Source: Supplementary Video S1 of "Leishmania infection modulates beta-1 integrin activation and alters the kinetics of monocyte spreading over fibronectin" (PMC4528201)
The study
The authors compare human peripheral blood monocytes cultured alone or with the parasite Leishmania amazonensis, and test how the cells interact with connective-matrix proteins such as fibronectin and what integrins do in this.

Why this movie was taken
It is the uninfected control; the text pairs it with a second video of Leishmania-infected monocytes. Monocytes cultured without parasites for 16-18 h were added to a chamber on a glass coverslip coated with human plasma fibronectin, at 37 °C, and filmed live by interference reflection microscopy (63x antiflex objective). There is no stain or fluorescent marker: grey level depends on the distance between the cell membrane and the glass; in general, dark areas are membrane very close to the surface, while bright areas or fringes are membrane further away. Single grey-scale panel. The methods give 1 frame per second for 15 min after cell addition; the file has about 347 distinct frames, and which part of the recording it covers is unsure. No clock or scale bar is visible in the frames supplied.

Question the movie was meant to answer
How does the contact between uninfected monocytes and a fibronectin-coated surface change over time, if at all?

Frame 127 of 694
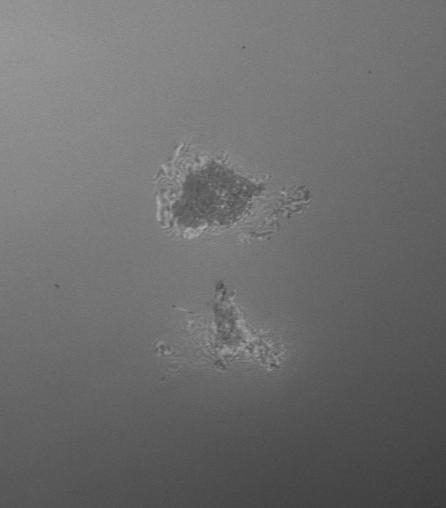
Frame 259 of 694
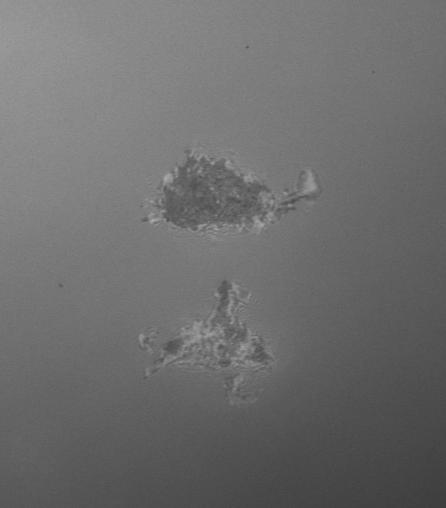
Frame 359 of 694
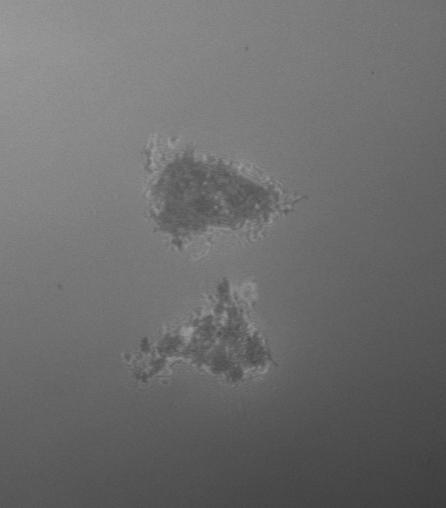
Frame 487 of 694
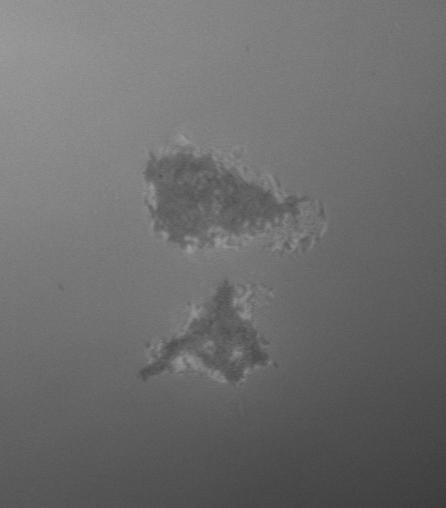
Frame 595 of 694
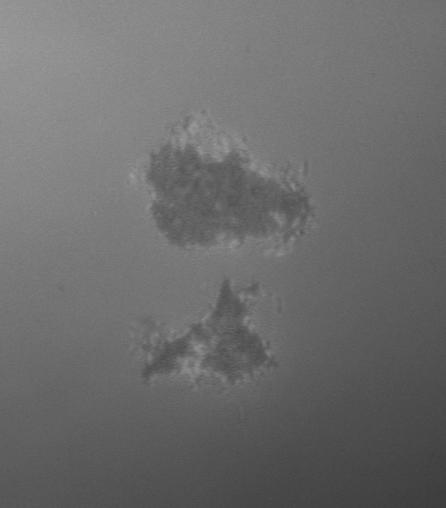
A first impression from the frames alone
Early outlying footholds set the final footprint; later contact mostly fills in behind them. Seen: the central cell's overall length, from broad end to process tip, is nearly the same at frame 127 as at frame 693, although its dark contact grows several-fold. The outlying patch beyond its process sits near the final tapered end. The lower cell's upper foot, planted by about frame 80, stays where the upper tip is at the end, and the lateral arm tip is near its final place by about frame 139. Inference: a few pioneer anchors fix the outline early, and integrin-based contact then fills in between them. This differs from the textbook picture of a contact disc widening steadily from the centre. The notes describe individual anchors but not this shared layout rule.

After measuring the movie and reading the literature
Early outer footholds only partly set cell footprint
In one of two white blood cells filmed settling on a sticky surface, contact began at separate points and spread between them, while the other cell mostly widened outward from one patch, so early footholds setting the final footprint is not a shared rule here.

Two uninfected monocytes spread on fibronectin in this movie. The reader proposed a shared rule: a few early outlying anchors fix the final footprint, and later contact fills in between. The rule holds, in part, in 1 of 2 cells. The tests that would show cause (many cells, shape before landing, patterned fibronectin, labelled integrin) could not be run.

The central cell goes against it. Its membrane length is nearly steady (165 px at frame 127, 184 px at the end) while dark contact grows 3.6-fold, as the reader saw. But the outline of the contact grows in step with its area (0.28 and 0.27 of final at frame 127; 0.94 and 0.97 at frame 595) and never exceeds what growth from a single seed gives at the frames tested. Only 11% of later contact falls inside the early contact hull, as for plain dilation. The foot at the process tip is close to the glass around frames 133-249, mostly lost until about frame 539, then remade. Its place persists; its contact does not.

The lower cell fits better. A foot at its upper end is present in 82-97% of frames after about frame 63, depending on settings. Separate feet at frame 201 give a contact span far ahead of area: 0.69 against 0.15 of its frame 451-499 footprint at frame 279, where single-seed growth gives at most about 0.15. Early gains also lie inside the membrane margin more than dilation predicts. Several readings oppose a fixed layout. The base foot is lost at about frames 205-315, the arm tip darkens mostly after about frame 340, and the right corner near frame 600. The lead disappears against three random seeds at frames 201-241 and is weak at the darkest threshold. Contact peaks at 1.34 of its final area and then shrinks; only about half of mid-movie contact is kept, against over 90% in the central cell. A blurred halo before dark contact already covers 49-90% of the final margin, depending on threshold, so shape before landing remains a live cause.

In the infected-cell movie an outlying spot persists in place from frame 161 to 701, yet by eye contact never fills up to it, while the main patch grows and shrinks. That is one cell and not a fair replicate.

The source plots contact area, not corners or outlines. Early outlying contacts that are later overrun are known in fibroblasts, and filopodia-first spreading by IRM in HeLa cells and platelets. What remains is a new case of a known kind in one monocyte, with a counter-example beside it.

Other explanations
1) Pioneer anchors fix the outline and integrin contact fills in (reader's view). For: 1 of 2 cells shows span ahead of area, beyond one seed; its early gains lie within the earlier margin above null. Against: fails in the central cell; only 1 of 5 marked sites is both early and nearly continuous; lower-cell contact is lost as well as gained. As a shared rule about 0.08. 
2) The cell arrives already shaped and its outline is the projected body. For: the lower cell's halo in frames 1-29, before dark contact, holds 90% of the final margin at the loosest threshold. Against: only 66% and 49% at stricter ones, hull IoU 0.50-0.68; blurred light is a poor outline. Not separable from the best explanation here; perhaps 0.3 as the main cause in the lower cell. 
3) One disc widening from the centre in both cells. For: central patch. Against: separate feet in the lower cell. About 0.1. 
4) Threshold, focus or drift artefact. Focus varies, and the lower cell's lead depends on threshold (weak at 0.94, clear at 0.98 and 1.00), though the separate feet are also visible by eye. About 0.07.

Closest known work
Nearest opened: PMC4167701 (passages). Fibroblasts on fibronectin: filopodium contacts form first, the lamellipodium then advances to and over them, and contacts grow. Same: outlying contact first, fill-in after. Differs: integrin-labelled fibroblasts, micrometre filopodia, no whole-cell footprint measure. 
PMC8106957 (passages): IRM of HeLa cells on fibronectin, filopodia first, then irregular lamellipodia that pause or retract. 
PMC7281675 (passages): IRM of platelets, filopodia then lamellipodia on collagen IV. 
PMC4776100 (part): platelets with two spreading modes. 
PMC9455874 (abstract opening only): protrusive versus adhesive immune-cell spreading. 
What is left as new: a span-versus-area description in one human monocyte, with a counter-example beside it.

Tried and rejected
- One threshold for both cells failed on the lower cell (scattered light); cell-specific thresholds were used and varied. 
- A cut at y=287 put the lower cell's tip in the upper cell's mask; moved to 268. 
- Speck tracking and cumulative phase correlation were not trustworthy for drift. 
- 'Later contact falls inside the earlier margin' (0.93, central cell) looked strong until dilation gave 0.86. 
- The dilation null is biased for the lower cell before frame 181, when it grows from one foot only; so the one-seed and three-seed nulls were added. 
- A search for earlier monocyte IRM work by the same group did not find it; not evidence of absence. 
- Could not be run: many cells, cell shape before landing, patterned fibronectin, integrin imaging.

